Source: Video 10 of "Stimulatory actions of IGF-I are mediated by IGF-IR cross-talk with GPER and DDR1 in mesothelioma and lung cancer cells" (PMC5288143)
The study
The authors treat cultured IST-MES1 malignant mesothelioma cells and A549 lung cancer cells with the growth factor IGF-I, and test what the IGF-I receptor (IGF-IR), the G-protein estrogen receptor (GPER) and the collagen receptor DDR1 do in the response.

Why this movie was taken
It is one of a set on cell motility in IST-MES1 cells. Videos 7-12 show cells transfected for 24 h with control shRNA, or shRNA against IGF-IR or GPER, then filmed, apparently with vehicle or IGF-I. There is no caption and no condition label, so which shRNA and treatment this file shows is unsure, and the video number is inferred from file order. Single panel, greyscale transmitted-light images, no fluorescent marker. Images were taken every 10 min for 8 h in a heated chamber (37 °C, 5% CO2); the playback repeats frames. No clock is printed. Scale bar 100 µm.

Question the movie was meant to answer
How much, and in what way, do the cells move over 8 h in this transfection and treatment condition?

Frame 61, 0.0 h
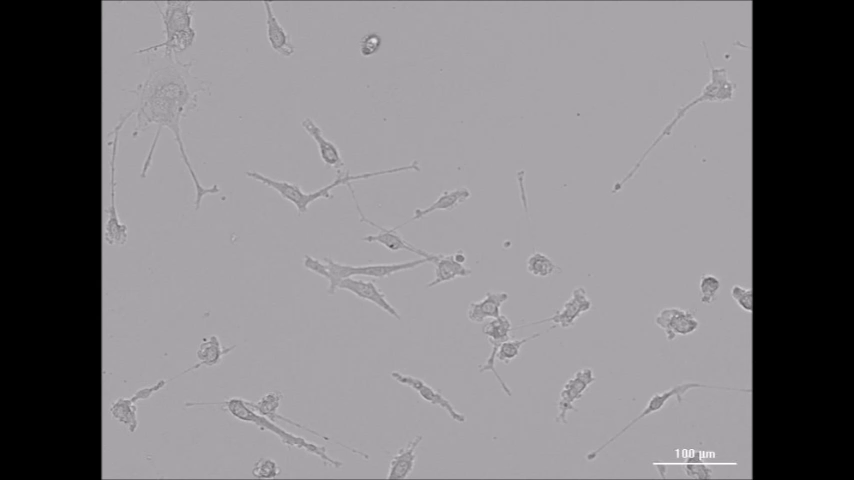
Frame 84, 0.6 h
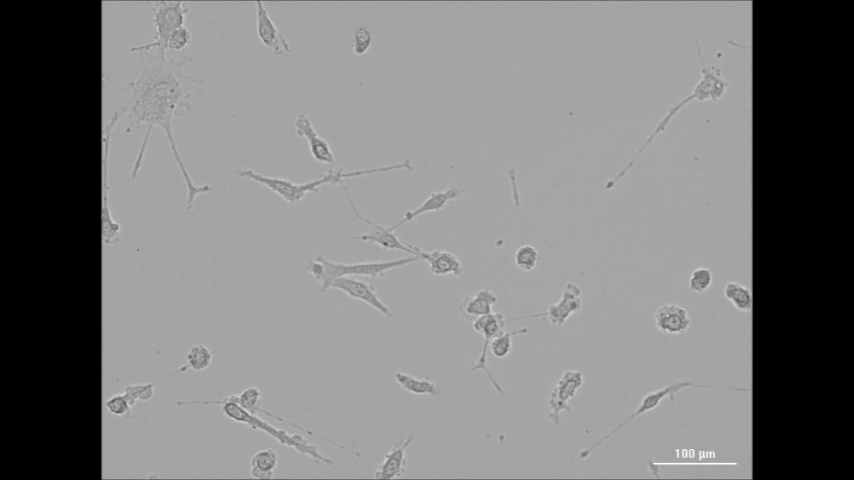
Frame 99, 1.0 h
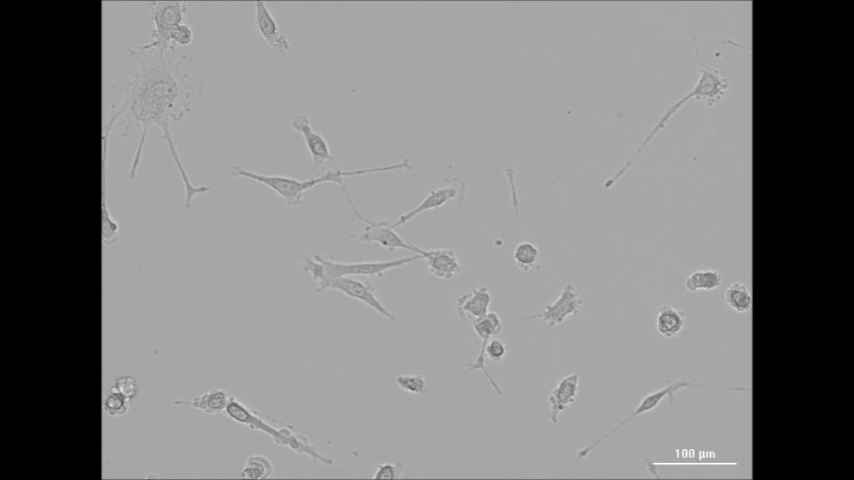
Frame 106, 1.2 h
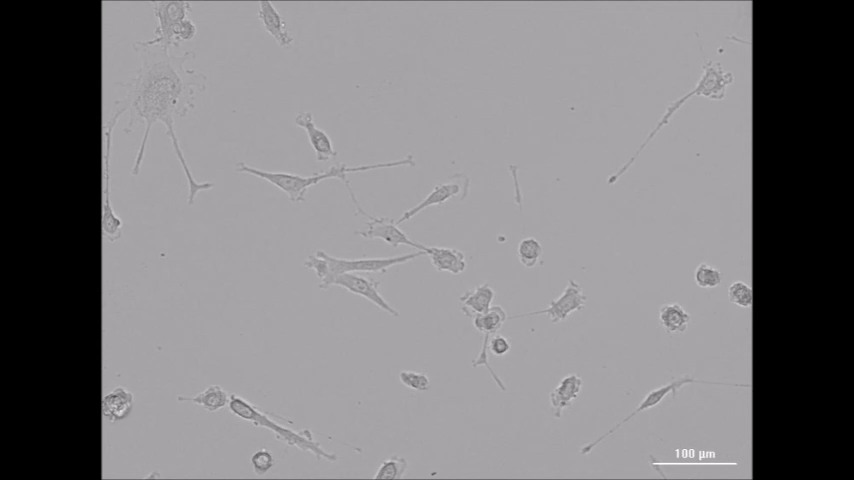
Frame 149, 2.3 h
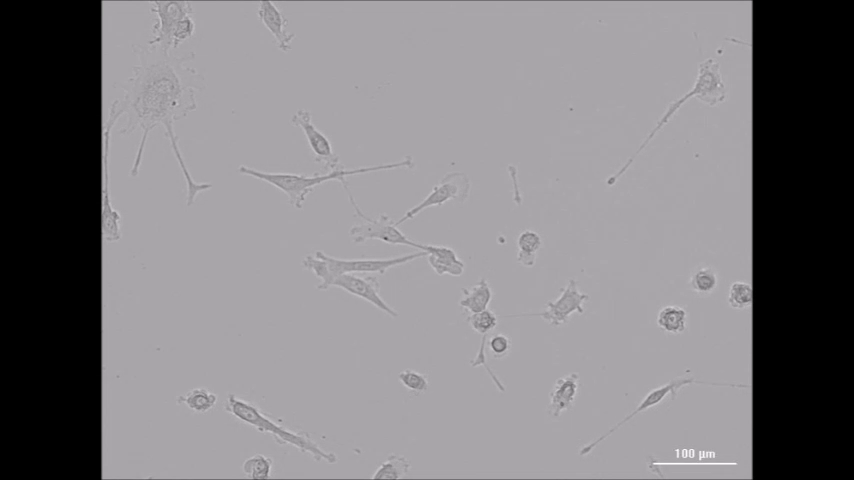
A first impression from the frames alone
A rounded cell creeps about 30 µm toward an adherent strand while keeping a lasting bulge at the opposite end. Seen: this is one of very few steady displacements in the film. The body moves toward the strand, about half the distance by 2.3 h, and ends pear-shaped and joined to it. From about 1.2 h a pale bulge sits on the side away from the strand. It later gains a clear neck and persists to the end, unlike the rapidly changing blebs of other rounded cells. So the cell advances with its bulge at the rear. Inference: the strand may be an old retraction fibre or abandoned arm that is pulled on or used as an adhesive track, while the bulge acts as a uropod or a stabilised rear bleb. This would be movement along a cell's own earlier path without a visible lamella, with IGF-IR targeted. Passive elastic shortening of the fibre is the main alternative.

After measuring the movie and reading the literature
Tethered rounded cell stretches back along its fibre
A rounded cancer cell that was already tied to a leftover strand moved its body about 30 µm along that tie while its opposite edge stayed almost still, so it became longer rather than crawling away.

What this film cannot test comes first. Cells are unlabelled, no fibre was cut and no drug was added, so the force behind the movement is inference. The clock is also broken: there are 31 distinct images, ten of them shown twice, so I ordered images by content.

A round cell right of centre was said to creep about 30 µm toward a separate strand, joining it at the end, with a lasting bulge behind. The displacement is real: 29-32 µm against five fixed landmarks, in line with the strand. It is not the largest in the film: another small round cell slides roughly 80 µm along its own fibre, part of that judged by eye.

Two parts of the description change. The cell does not find the strand: a hair-thin link is there in the first images, is lost to noise mid-film, and thickens at the end. And the bulge is not carried along: its rim stays almost fixed (a noisier re-test allows 2-3 px of movement) while the front advances and the cell lengthens from about 29 to 51-53 µm. The strand itself keeps its length until the last images.

So the cell stretches along an existing tether more than it migrates. Of five rounded cells with a visible link here, three move along it and two do not; a near-fixed fan at the rear is seen in one of five, and in none of four other distinct movies. One of those four (vehicle, shGPER) shows a spindle cell pulling back toward its own fibre and rounding. One cell beside an unlinked strand does not approach it (s007).

Much of this may be simple shortening of the tether. The sliding neighbour slows and stops as its fibre is used up, one linked cell jumps in a single step, and another link breaks and recoils. The target differs in one respect: it goes fast, nearly stops, then speeds up (1.26, 0.28, 0.91 px per image) as its front tapers and the connector thickens. That favours active re-spreading on top of shortening, but image intervals are unknown.

The title card reads IGF-I/shIGF-IR, but no link to the knockdown can be drawn: one cell, and the IGF-I/shRNA control was not among the movies opened, since s007 and s008 are the same file.

The source paper reports overall motility and Boyden counts. Re-spreading along tethered retraction fibres is established for dividing cells, and interphase rounding leaves such fibres. This is an ordinary variant seen in one cell.

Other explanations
1. Shortening of the tether alone (elastic recoil or fibre contraction). For: fastest early; J decelerates to a stop; a linked cell jumps in one step; another link visibly breaks and recoils. Against: late speed-up with tapering and thickening in the target; passive relaxation should only slow. Unknown image intervals weaken this. About 25%.
2. Whole-cell amoeboid movement with a uropod or stabilised rear bleb (first reader). For: persistent, necked, opposite the movement. Against: rim near-fixed while the body moves, length nearly doubles. About 8%.
3. Chance contact with debris or another cell's arm. For: ownership of the strand not seen. Against: link present from first images; 1 of 1 unlinked cell (s007) does not approach a strand. About 6%.
4. Drift, focus or splicing. Drift excluded by landmarks; replay damages the clock only. Below 1%.
5. Mitotic rounding and re-spreading: no division seen, not tested with a DNA marker. Unlikely.

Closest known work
Nearest opened: PMC7614879: rounded mitotic cells stay tethered by retraction fibres fixed at their tips, and daughters re-spread along them to re-occupy the old footprint. Same: return along a tether. Differs: mitosis; here no division seen and one near-fixed edge.
PMC10165398 (opened): interphase HeLa cells rounding on partial detachment leave retraction fibres and can re-spread. Differs: enzyme-induced; return along a single fibre not in the passages read.
PMC8257581 (opened): cells retrieve their own long-lived footprints on micropatterns. Differs: deposited footprint, not a physical tether.
PMC4328143, PMC4522647 (abstracts only): stable-bleb and leader-bleb migration, where the whole cell moves.
Left as new: only one filmed, unlabelled non-dividing mesothelioma cell doing this with a pale fan kept at the far side.

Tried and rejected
- My first claim that the target moves most was wrong: cell J was missing from the list.
- Single-threshold rear edge fell to 253-257 once the bulge became pale. The noise-scaled one recovered the rim but mis-set early fronts (floor 240), failed in frames 65 and 73 and dipped to 254-258 in 138, 181, 245. The third version dropped to 245 or overshot to 276-279 in many images; only its medians are used and its fitted slope is discarded.
- Dark dot beside the cell rejected as landmark: it shifts 6-8 px between frames 152 and 173. Left Y-shaped foot rejected: it changes shape.
- Nominal time axis rejected.
- s011 fibre-tip tracking failed mid-movie (match 0.16-0.3).
- s012 'cell with fan' is two touching cells.
- J's tracked path before frame 109 rejected because of the neighbouring cell.

